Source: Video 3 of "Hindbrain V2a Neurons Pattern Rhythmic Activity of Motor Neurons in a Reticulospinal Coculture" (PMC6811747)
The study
The authors culture two excitatory neuron types, HB9+ spinal motor neurons made from mouse embryonic stem cells and Chx10+ neurons from embryonic mouse hindbrain, separately and together on mouse cortical astrocytes, and record their spontaneous activity with patch clamp, multielectrode arrays and calcium imaging.

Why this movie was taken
To look at spontaneous activity cell by cell in a culture of HB9+ neurons without Chx10+ neurons, 32 days in culture. No drug or stimulus is described. Grey shows the calcium dye Rhodamine3 (Rhod-3 AM; brighter when calcium rises), which is not specific to neurons; the HB9:GFP signal used to identify the neurons is not shown. Yellow boxes are the regions used to measure GFP+ neurons. Single panel, widefield fluorescence, room temperature. Each pixel's minimum over the whole recording was subtracted, so brightness is relative. The clip covers 1–15 s of an 80 s recording in 150 frames (about 0.09 s apart if evenly spaced). No scale bar or clock.

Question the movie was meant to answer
Does calcium change spontaneously in the HB9+ neurons, and how does its timing compare between cells?

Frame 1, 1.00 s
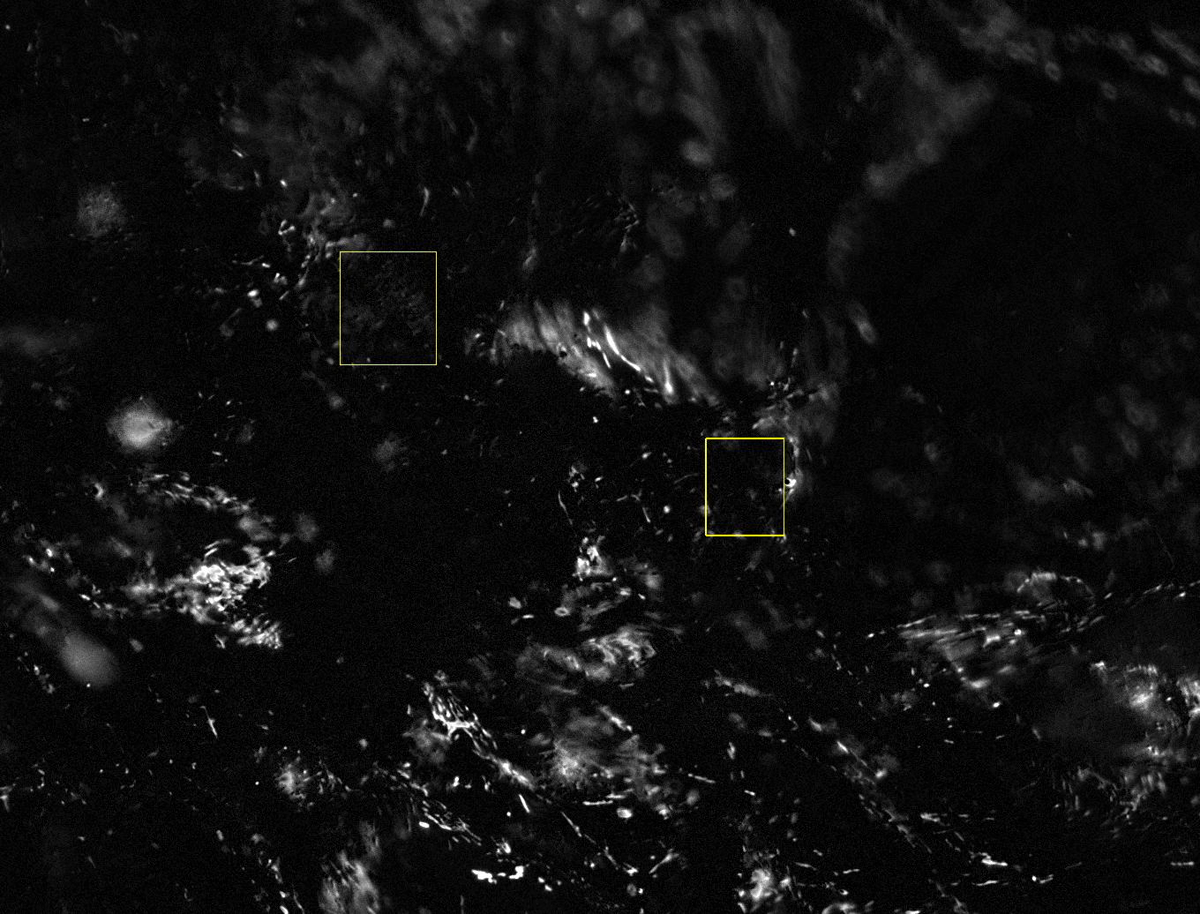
This culture holds HB9+ spinal motor neurons, 32 days old, on a bed of cortical astrocytes. Motor neurons are excitatory, and in the rodent spinal cord they excite each other, through glutamate alone in juvenile animals (PMC5851534), so a network without Chx10+ partners could still excite itself. When a neuron fires, voltage-gated calcium channels open and calcium rises in the soma within tens of milliseconds, then is pumped out or buffered over a second or so. Synaptic coupling should make cells rise together, whereas independent pacemaking should leave them out of step. Astrocytes also load Rhod-3, and their calcium usually moves more slowly, through release from internal stores.

At this moment both boxed HB9+ neurons sit close to their lowest calcium of the recording, since almost no signal remains in either box after minimum subtraction. Other cells stand above their own minimum: a few rounded bodies glow diffusely, and streaked, broad patches between and below the boxed neurons probably belong to astrocytes. The short bright rods and threads there may be mitochondria, where rhod-type dyes often collect; organelle movement would also survive the subtraction. One frame cannot separate ongoing calcium signals from slow drift or bleaching, so the neurons appear to be between events.

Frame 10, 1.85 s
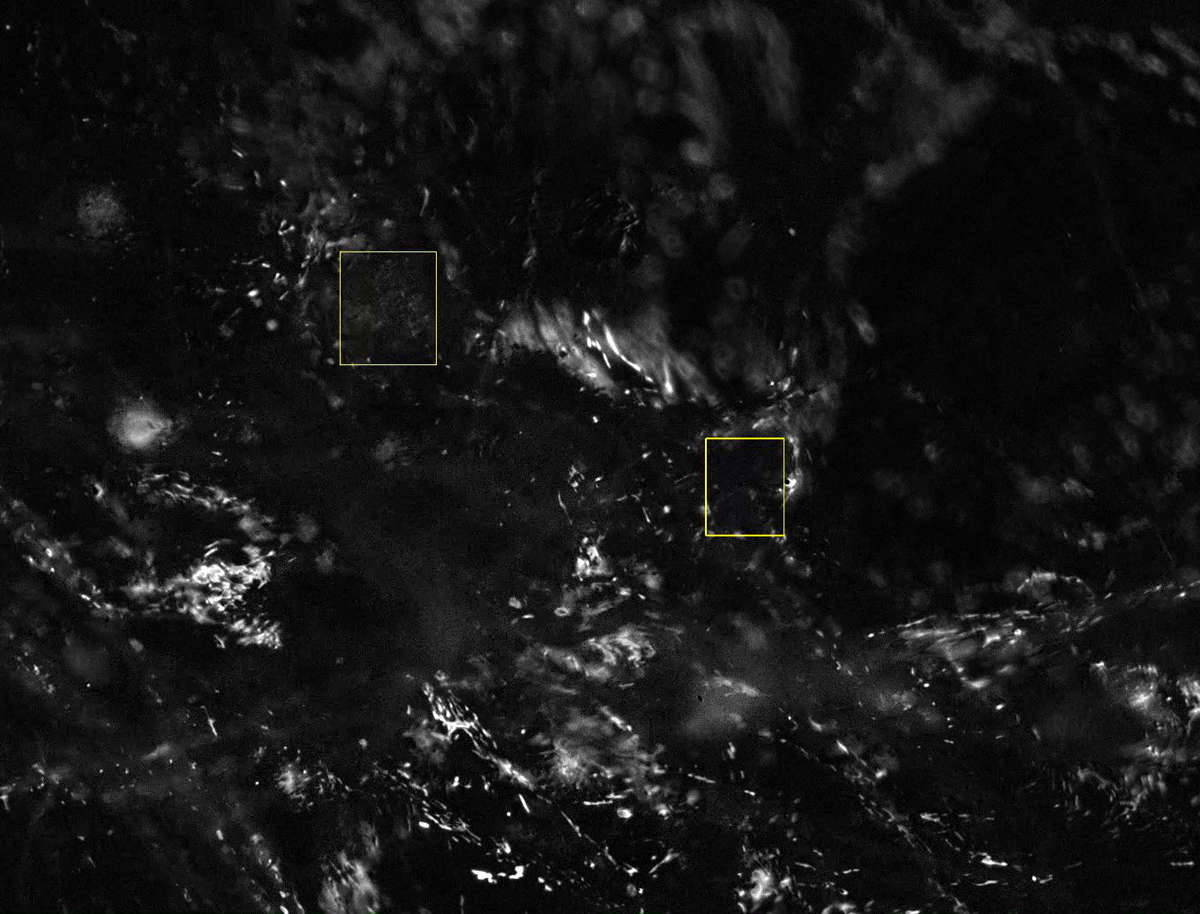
Neurons across the culture raise their calcium together, at the very end of this interval. Little changes in most of them until 1.75 s, then within about 0.1 s a diffuse glow appears, strongest just below the right boxed neuron and in neurites toward the lower left, while thin processes brighten faintly even at upper right. So fast an onset over such a distance suggests a synaptically driven volley of firing opening voltage-gated calcium channels, rather than an astrocyte wave, which usually spreads over seconds. The haze is probably out-of-focus neurites and somata. Lamp flicker is not excluded by one frame, though the patchy pattern makes it less likely.

The boxed HB9+ neurons show at most a faint rise, so whether they join is still unclear. Before the volley, a spindle-shaped, beaded process between the boxed neurons jumps within one frame at 1.09 s and then decays, in step with a thick neurite at the far upper right. Such shared timing suggests branches of one neuron firing on its own. An elongated cell at the far left lost most of its signal by 1.85 s, as expected if calcium was being cleared after an earlier, separate event. The streaked, rod-filled patches barely change, fitting slow drift or organelle signal.

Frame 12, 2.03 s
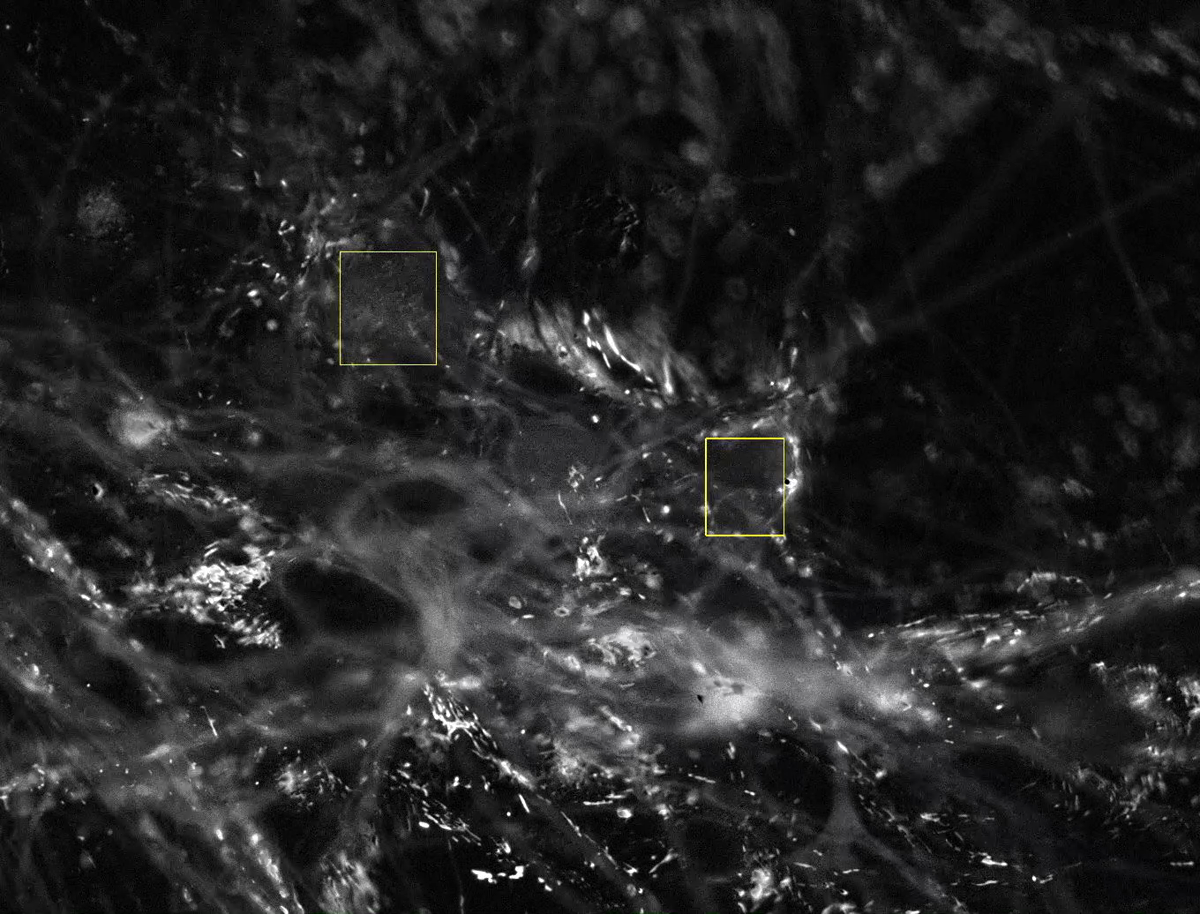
The volley grows into a network-wide burst, with neurons across the culture taking up calcium in soma and neurites within about 0.2 s. Signal rises through 1.94 s and more steeply by 2.03 s, which suggests that cells fire repeatedly and calcium enters faster than it is cleared. A dense web of neurites converging below the left boxed neuron stands out, along with a branching, multipolar neuron lower right whose body starts about one frame after its neighbours. Long, thin processes, probably axons, also appear across the previously silent upper right. Though dim, they rise on the same time course as the lower half, so any direction of spread is too fast to resolve here.

Both boxed HB9+ neurons now rise steeply and by similar amounts, in step with each other, as does a large rounded cell between them. They probably join the burst, but the tissue just outside each box rises about as much, so out-of-focus neurites could supply the signal in widefield. The rod-filled patches and the bright round cell at far left change little beyond the added haze, which argues against lamp flicker. Such speed fits recurrent excitatory synapses, although the movie does not identify the transmitter.

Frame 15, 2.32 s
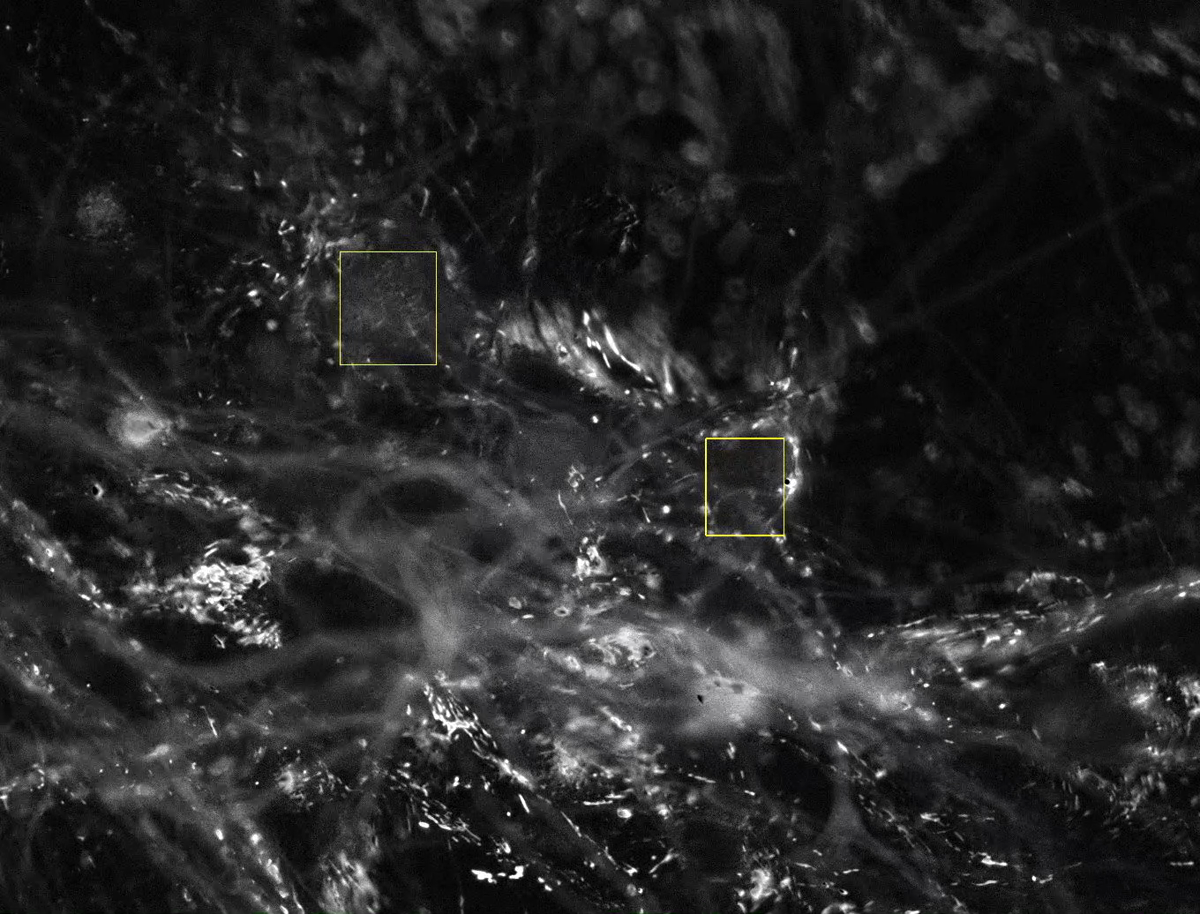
The burst has passed its peak and calcium clearance now outpaces entry, so firing has probably slowed or stopped in most neurons. Signal still climbs to a maximum at 2.13 s, then declines gradually through 2.32 s, much more slowly than it rose. That asymmetry fits channels that open within milliseconds, followed by slower removal through pumps, exchangers and buffers.

Thin neurites dim a little sooner: the fine web toward the lower left and the long, probable axons at upper right lose about a fifth of their rise, while the body of the multipolar neuron at lower right holds somewhat more. Thin processes have more membrane per volume, so pumps probably empty them sooner, although the difference is small and haze overlaps it.

Both boxed HB9+ neurons peak with the network at 2.13 s and have each lost about 15% of their rise by 2.32 s, as has the large rounded cell between the boxes. The two boxes therefore rise and fall together, within one frame. Their surroundings do the same, so participation of the somata is likely but not isolated. What ended the burst, whether synaptic depression or spike-activated potassium currents, cannot be told here.

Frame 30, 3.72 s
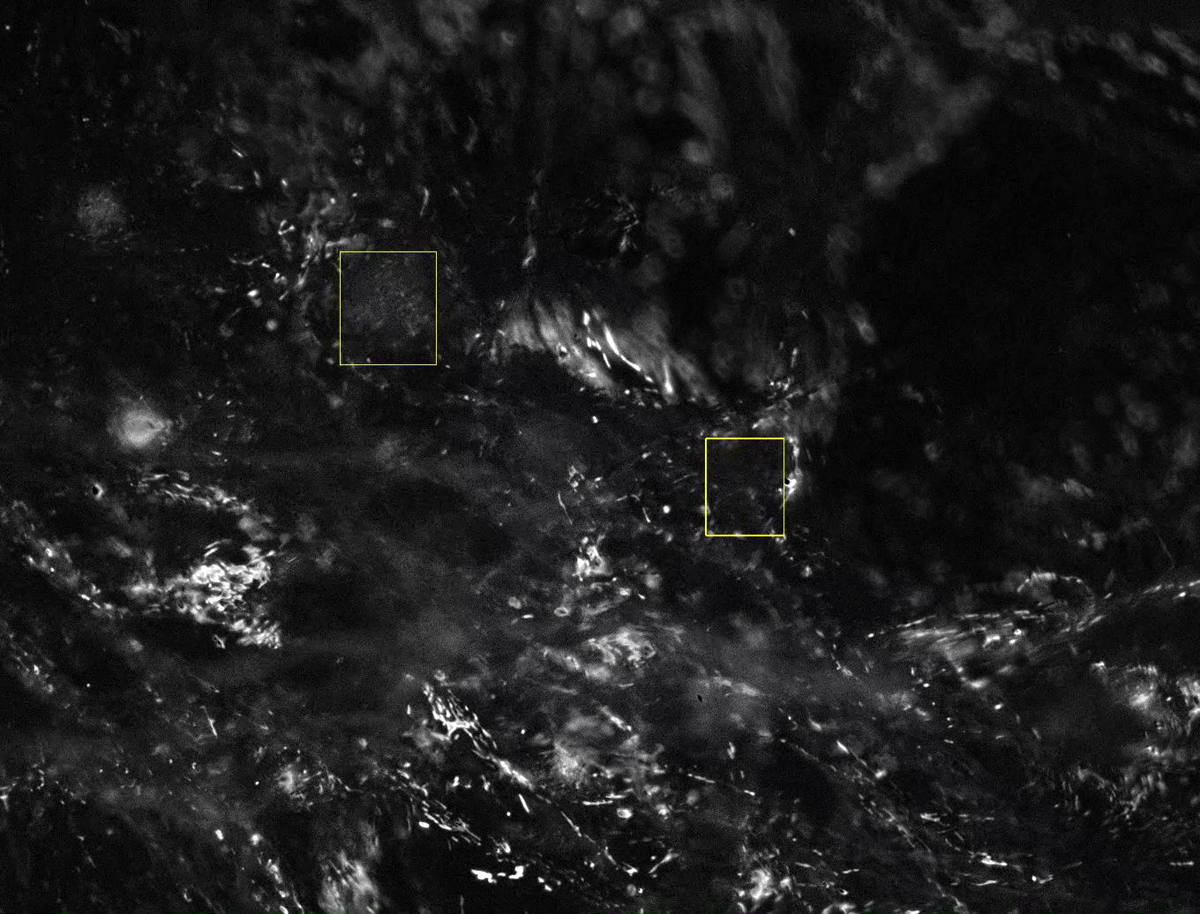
Most neurons are returning toward resting calcium: signal falls steadily, faster until about 2.8 s and then in a slower tail through 3.72 s. Such a decay fits pumps and exchangers working fastest when calcium is high, although it also includes calcium unbinding from the dye. Room temperature probably slows the clearance. One neuron fires again on its own. The beaded process between the boxes and the thick neurite at the far upper right jump within one frame at 2.60 s, then decay, so they escape the network's silence.

The fine neurites and probable axons at upper right have nearly gone dark, and the multipolar neuron at lower right has faded into its surroundings. A weak haze remains where thick processes converge and over the broad bright area below the right boxed neuron, consistent with slower emptying of larger volumes.

Both boxed HB9+ neurons dim clearly. The left box keeps about half of its burst rise and the right box somewhat over a third. The left cell body now stands out further above its surroundings than at the peak, so its soma probably clears slowly. In the right box, a faint curved band fades along with the network; this could be the neuron's edge or a crossing neurite.

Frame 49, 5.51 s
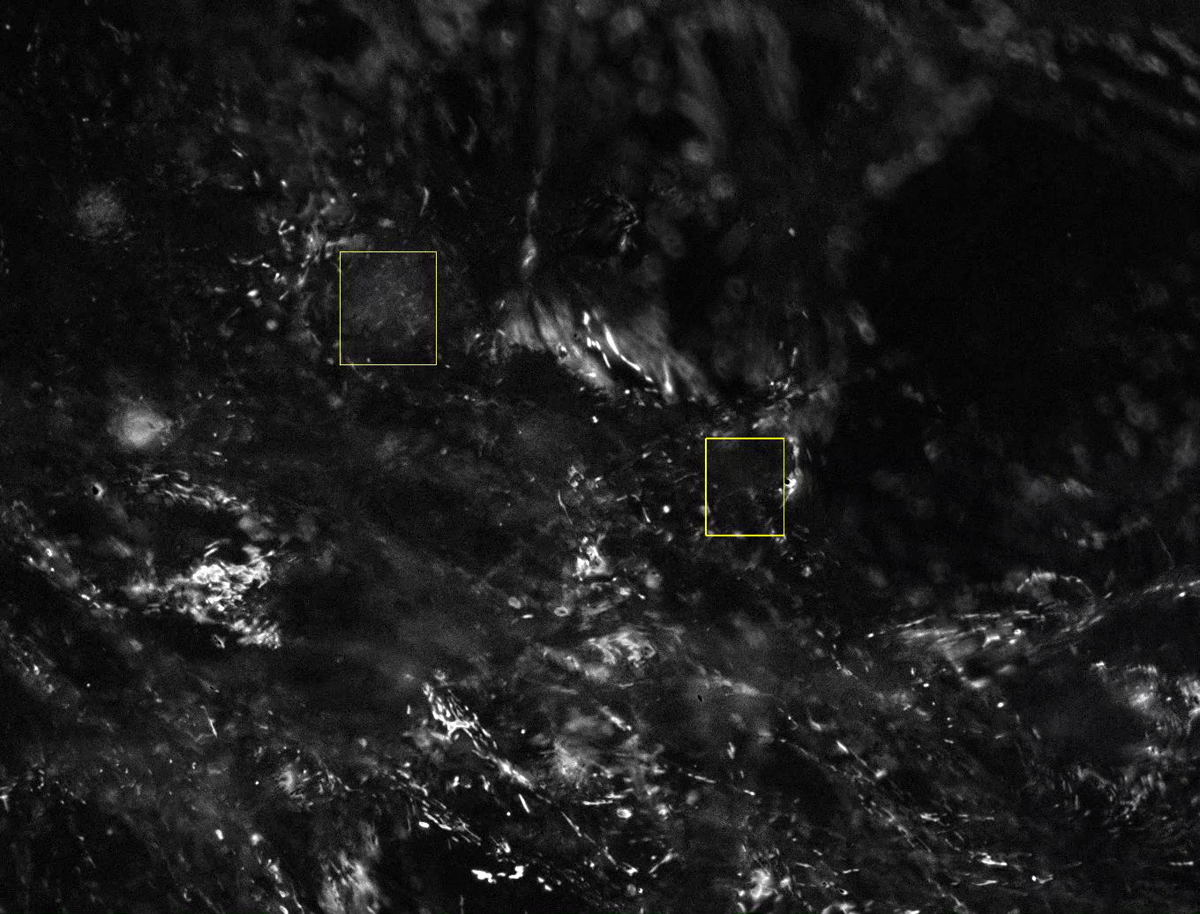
The network as a whole stays silent, and its neurons slowly clear the calcium left by the burst. The haze over the converging neurites and below the right boxed neuron thins gradually through 5.51 s. No second volley interrupts it, so synapses and ion channels have probably been recovering.

Individual neurons still fire by themselves. The beaded process between the boxed neurons, which ends in a spindle-shaped swelling, jumps within one frame at 3.82 s and again at 5.42 s, each time with the thick neurite at the far upper right. A rise that fast fits spikes opening calcium channels, and the shared timing suggests branches of one neuron rather than a glial cell. A cell just below the right boxed neuron gives a small transient at 4.85 s, and a lower-left neurite bundle gives a weak one near 5.0 s. None of these recruits the network, so single-cell firing alone does not suffice to start a burst.

The left boxed HB9+ neuron rises very slightly during this quiet, without a sharp event. Slow somatic calcium, glial signal or drift could explain that. The right boxed neuron shows little change.

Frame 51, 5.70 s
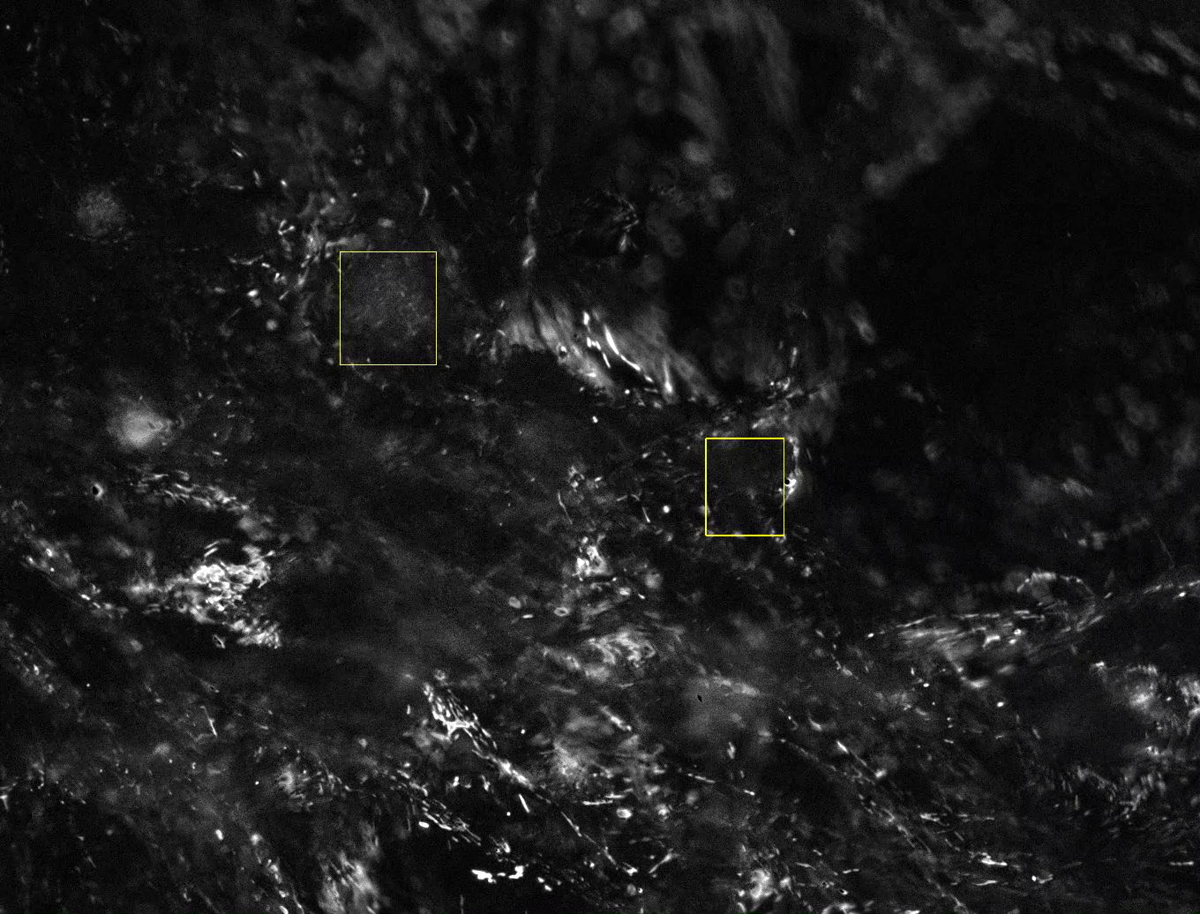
One neuron fires just ahead of any wider response, about 3.9 s after the first volley began, and may be starting a second. Between 5.51 and 5.60 s the network stays quiet; then by 5.70 s a compact cell below the right boxed neuron brightens, the same cell that fired alone at 4.85 s. A string of small swellings lights with it: a cluster around the left boxed neuron, several along the upper edge of the right one, and others toward the lower left. These are probably varicosities of its axon, so this neuron may synapse on both HB9+ cells. The first volley also rose early beneath the right box, so the same neuron may lead each time. The quiet gap would fit synapses and channels recovering until a few spikes can recruit neighbours again, though one frame cannot yet confirm a network burst.

Neither boxed HB9+ neuron rises clearly, so any response there is absent, delayed or too small to see.

The beaded process between the boxes simply decays after its transient at 5.42 s, as expected from calcium clearance in a thin neurite.

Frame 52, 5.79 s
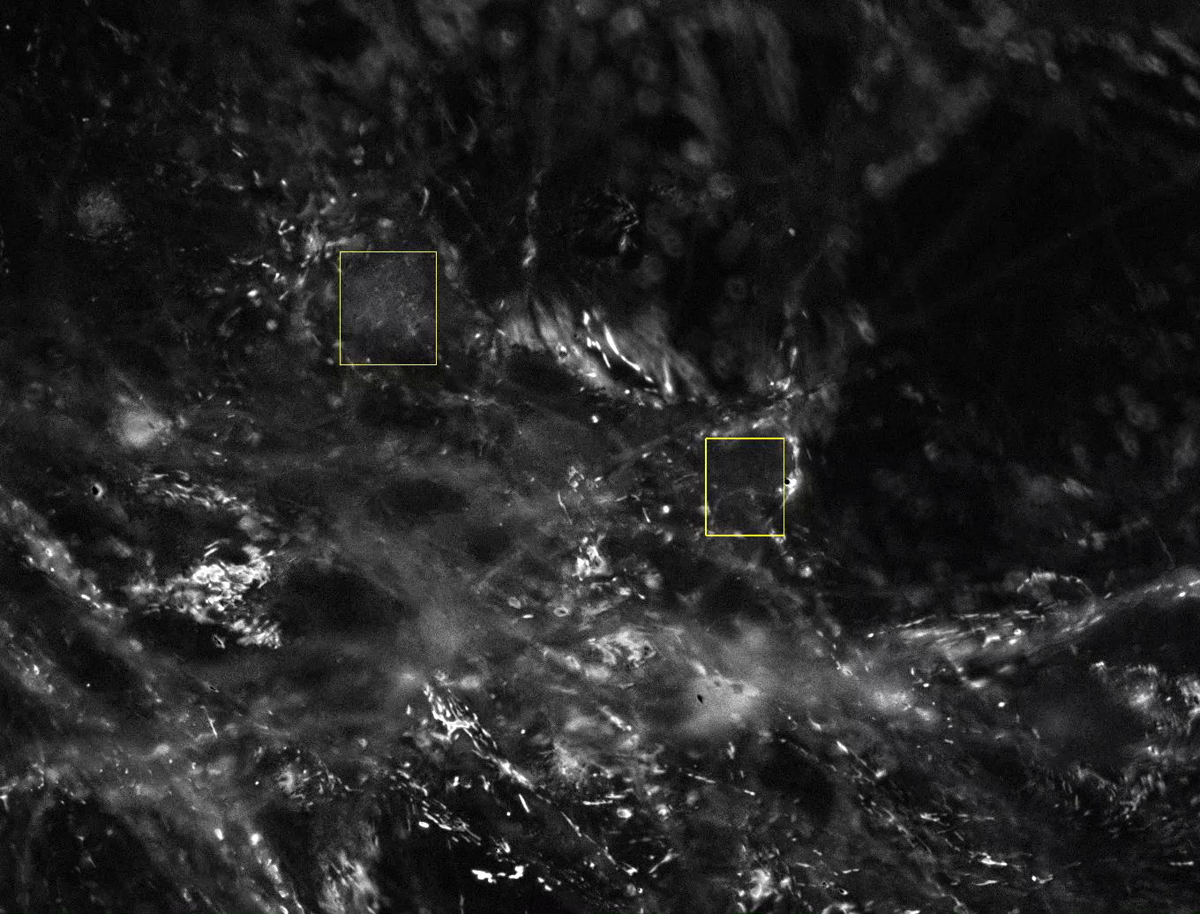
The second volley is now a network-wide burst: within about 0.09 s, neurons and neurites across the culture take up calcium together. The same structures respond as in the first burst, including the neurites converging below the left boxed neuron, the broad area below the right boxed neuron, and the bundles toward the lower left and right edge. Faint, probable axons also reappear across the dark upper right. This repeated pattern suggests that one recurrently connected network is being re-recruited, probably through excitatory synapses, once it has recovered. The cell below the right box fired one frame earlier, which fits a leading role but does not prove it.

Both boxed HB9+ neurons rise sharply in this same frame, each by somewhat over a third of its first-burst rise. In the right box, the faint curved band returns with the network, so whatever forms it, cell edge or crossing neurite, is linked to the burst. Tissue around each box rises equally, so out-of-focus neurites could still supply part of the signal. The rod-filled patches and bright round cell at far left change little, again arguing against lamp flicker.

